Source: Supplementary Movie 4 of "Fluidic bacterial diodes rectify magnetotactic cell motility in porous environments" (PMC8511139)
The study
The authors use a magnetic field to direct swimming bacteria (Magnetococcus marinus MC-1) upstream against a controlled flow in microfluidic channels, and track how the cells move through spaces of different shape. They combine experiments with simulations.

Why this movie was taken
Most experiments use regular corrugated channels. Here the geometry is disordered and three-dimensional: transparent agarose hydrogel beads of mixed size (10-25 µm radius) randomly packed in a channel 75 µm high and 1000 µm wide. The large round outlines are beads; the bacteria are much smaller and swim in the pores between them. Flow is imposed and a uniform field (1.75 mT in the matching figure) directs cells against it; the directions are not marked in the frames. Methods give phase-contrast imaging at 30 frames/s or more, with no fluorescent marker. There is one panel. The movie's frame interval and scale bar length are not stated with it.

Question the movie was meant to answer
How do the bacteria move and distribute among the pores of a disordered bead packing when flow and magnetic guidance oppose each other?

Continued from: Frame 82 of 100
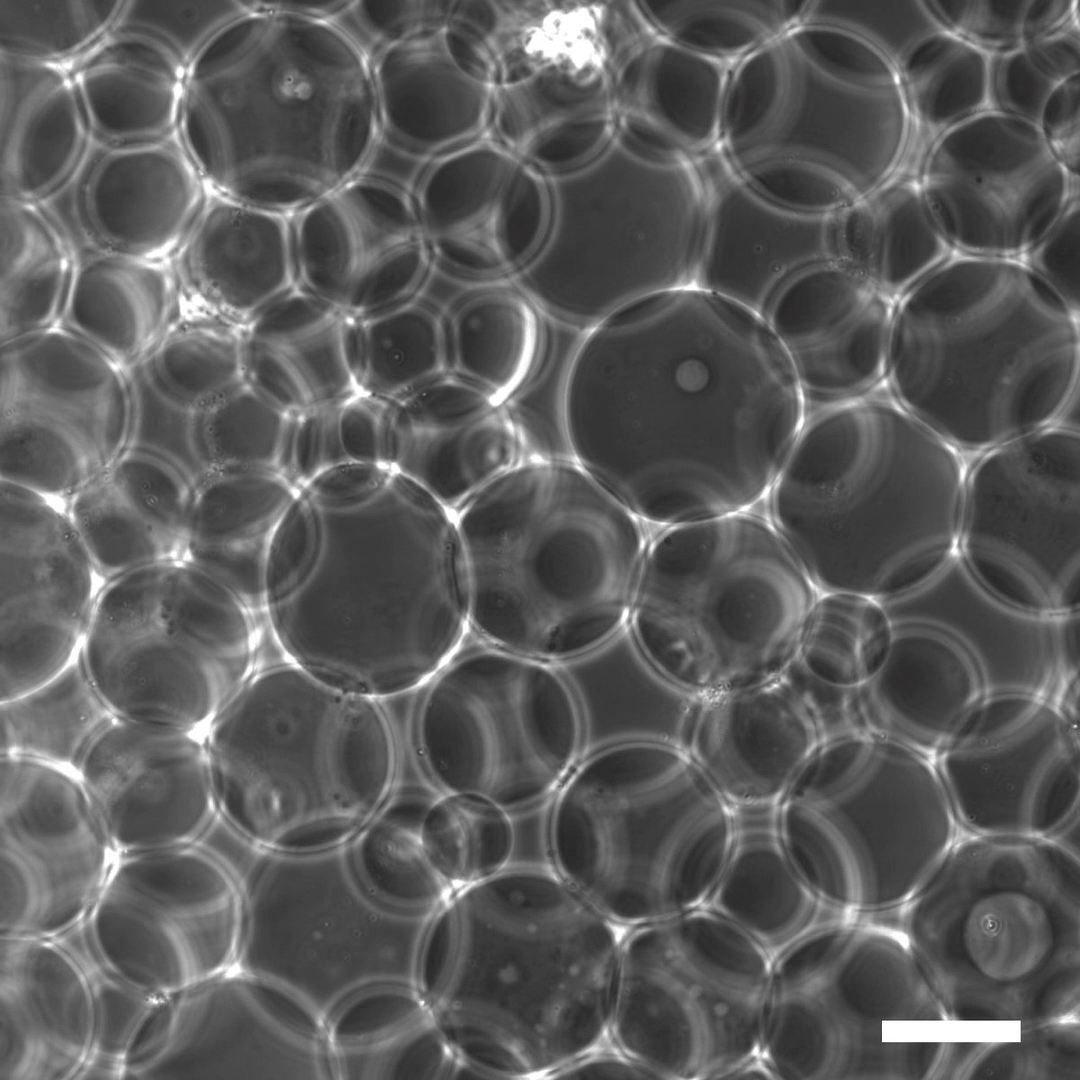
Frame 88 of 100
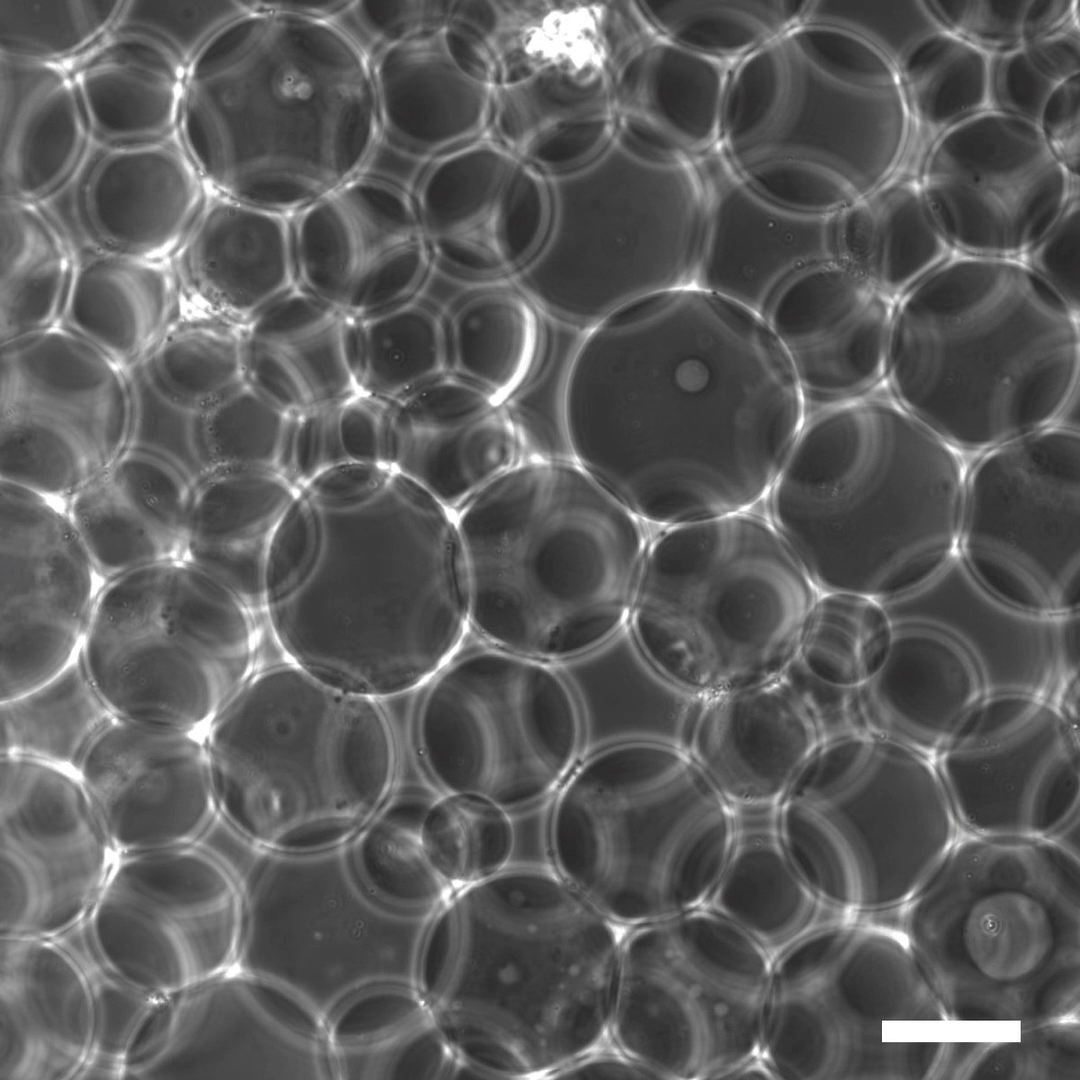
The MC-1 cells in the wide pore near the lower edge begin another large excursion: one moves to the far end of the pore, beyond the outer limit of most others, while about four stay in the group. A cell took a similar route early in the movie, so the pore seems to have a preferred circuit that only some cells enter at a time.

In the gap beside the far-side row, one bright cell follows the lower side almost back to the group, and another appears near the opposite edge and turns inward. Both look compact and bright because they lie at a similar depth. The gap is thus a return path for the group as well as an exit.

The escaped cell continues away along the bead margin. The groups beside the small bead and the bright clump rearrange in place, and the dark speck over the overlapping beads wanders by a cell diameter or two. Trapping with rare leakage still describes the packing; progress against the flow remains unresolved.

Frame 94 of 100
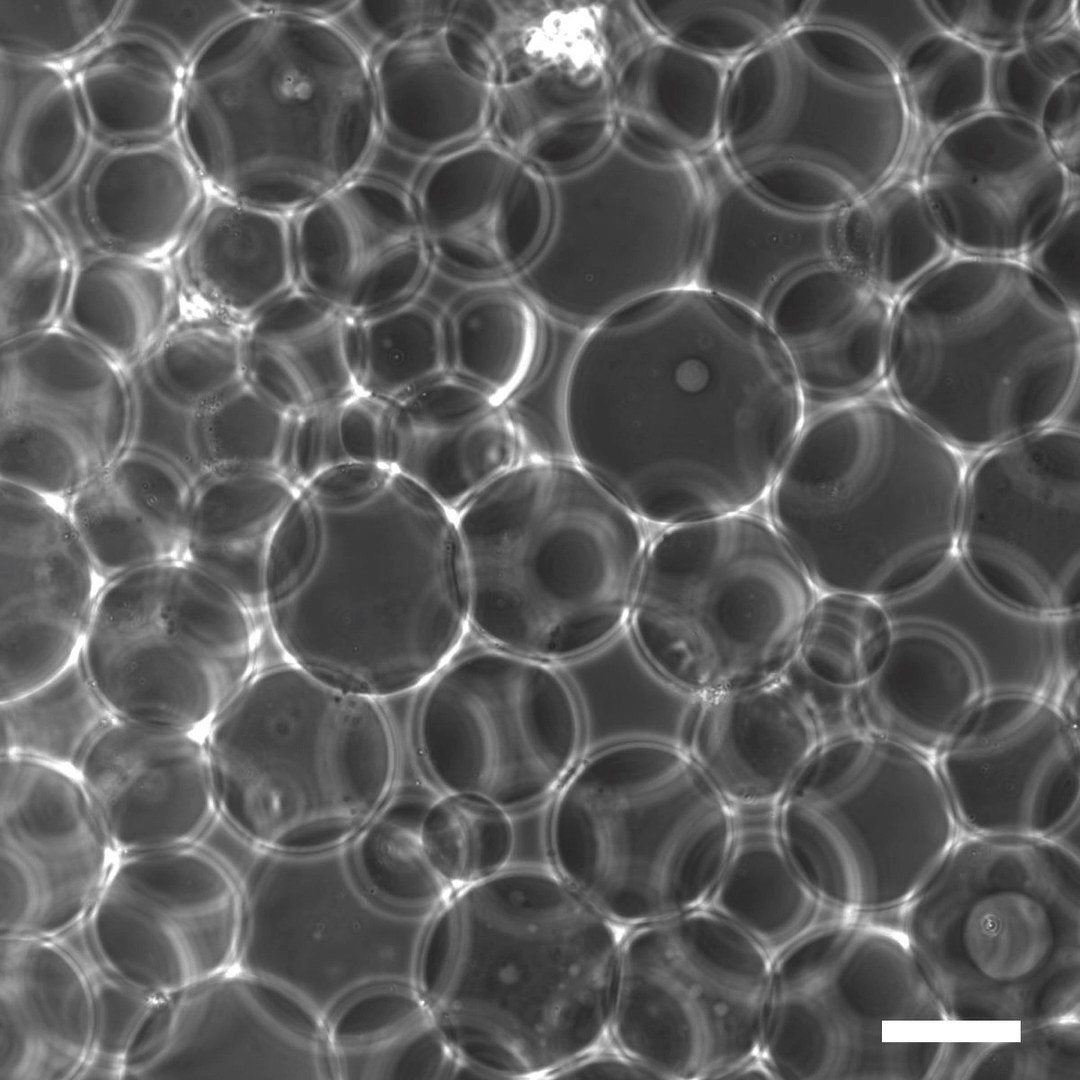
In the wide pore near the lower edge, the outlying MC-1 cell rounds the far end of its circuit and starts back along the other side, while four or five others stay in the group; the pore has not emptied. This wide loop spans some 15 to 20 micrometres, if the largest beads are 25 micrometres in radius, so it fills much of the pore without leaving it.

In the gap beside the far-side row, about four cells are out at once, one rejoining the group as others move outward. The two pores behave independently, as expected if each traps its own set of cells.

The cell that escaped the far-side group has now crossed to the next pore, dropping along the margin of the neighbouring bead. The two groups beside the small bead, and the busy one beside the bright clump, rearrange without build-up. The dark speck over the overlapping beads is still wandering and is not attached. Progress against the flow remains unresolved.

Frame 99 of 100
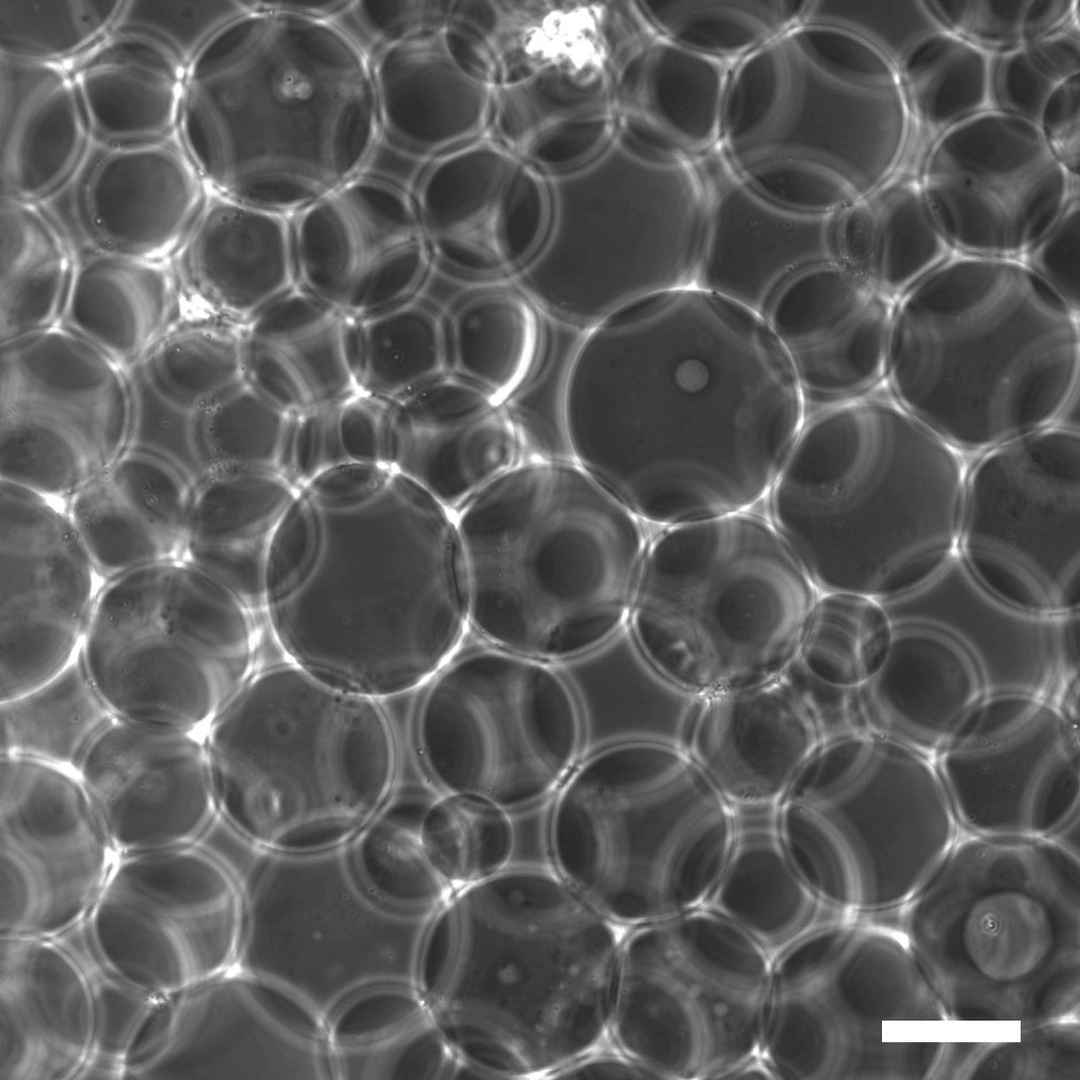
The MC-1 cells end the sequence much as they began, in the same pockets and still circulating. The wide pore near the lower edge holds about five, with the outlying one returning along the far side of its loop, and the gap beside the far-side row holds about four. The cell that escaped the far-side group is now roughly 60 micrometres along its path, at the margin of another bead. That is the longest transfer I can follow, and it shows that trapping is not absolute.

Beside the small bead the moving cells are still in two groups at the ends of one margin, with fixed grains between. The far-side group has the same layout on a similarly facing margin. One-sided holding of this kind suits cells thrusting along a shared field axis against flow around each bead, although only two such margins are clear.

The dark speck over the overlapping beads moves about two cell diameters and has never settled. Without marked directions, upstream progress remains unresolved.

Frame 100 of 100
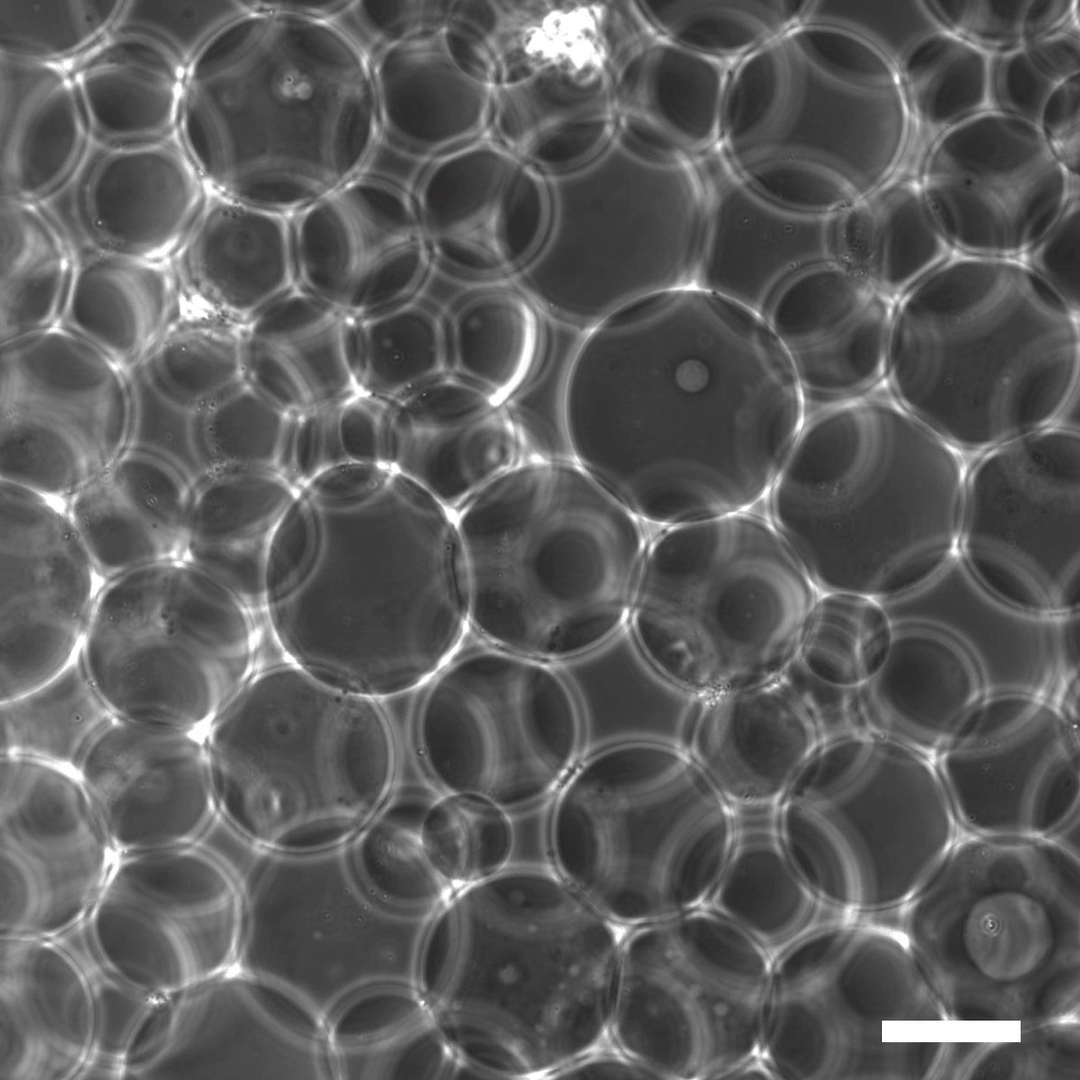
Even in this single frame step, MC-1 cells in the two groups beside the small bead shift by about a cell radius, while the grains between the groups, and a ringed pair over a neighbouring bead, stay fixed. The packing therefore holds both moving trapped cells and a few attached cells or particles. In the gap beside the far-side row, cells are still out on their excursions, with small changes in sharpness from depth.

Across the movie, the cells are distributed in about thirty small pockets, mostly where beads meet, and mill or circulate inside them while the remaining pore space stays almost empty. A few cells transfer between pockets, in more than one direction, and pockets persist without visible clogging. The likeliest cause is a near balance of upstream thrust and flow, with shear turning cells out of each pocket and the field turning them back. Without marked directions, net upstream progress is not demonstrated here.

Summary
MC-1 cells use their magnetite chain as a compass while flagella supply thrust; here that thrust should oppose the flow. Shear near bead surfaces can turn cells off the field axis, so progress should depend on local pore shape. The frame interval is unknown, so times are frame numbers. Lengths assume the largest beads are 25 micrometres in radius.

The beads stayed fixed. Most moving cells occupied about thirty small pockets, which together held about nine-tenths of the visible motion in a twentieth of the field. Cells moved about 0.6 micrometres per frame and many could be followed. Within pockets they milled or circulated: in the wide pore near the lower edge, three to eight cells were present in every frame, with cells swinging out and returning at about frames 8 to 31 and 85 to 100. One cell beside the largest bead completed a loop from about frame 10 to 49. The granular row at the small bead is two moving groups with fixed grains between them.

Transfers were few. One cell passed between the small bead's groups (frames 14 to 24), another joined a pocket that held one cell (about 61 to 73), and one left the far-side group and travelled about 60 micrometres (25 to 100). No pore clogged.

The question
The movie answers much of it. Cells distribute unevenly, trapped in many separate pockets and moving inside them, with occasional leakage and capture. The mean velocity of linked cells was close to zero compared with their speed, so there was little net transport across the field. This resembles the trapping seen in one of the study's regular-channel movies (Supplementary Movie 2), where cells loop beside each throat. In Supplementary Movie 1, by contrast, nearly all cells stream one way, and in Supplementary Movie 3 loops coexist with a central stream running the opposite way.

It does not show which way is upstream, because flow and field are unmarked, nor the flow itself. Thrust, flow, shear and magnetic realignment acting together is therefore an inference, though return journeys and full loops argue against simple adhesion. Cells that leave the focal plane are also missed.

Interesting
First, some pockets seem to keep one sense of rotation, and different pockets rotate oppositely. That would suit orbits set by local shear on either side of a fast stream. Confidence is low to moderate, because dense pockets are hard to link. Tracer beads would give the local flow, and reversing the field should remove the orbits or move them.

Second, at the small bead and at the far-side row, moving cells gather at both ends of similarly facing margins (frames 1 to 100). Cells thrusting along a shared axis into bead-contact crevices could explain this. Confidence is moderate for the layout and low for the cause, as only two margins are clear. Rotating the field while keeping the flow would test it.

Third, a dark speck over overlapping beads moved in almost every frame yet stayed within about 8 by 6 micrometres throughout. It is probably a single trapped cell, not an attached one; I am fairly confident that it is mobile. Switching off the field should let such a cell leave, whereas a tethered one would stay.

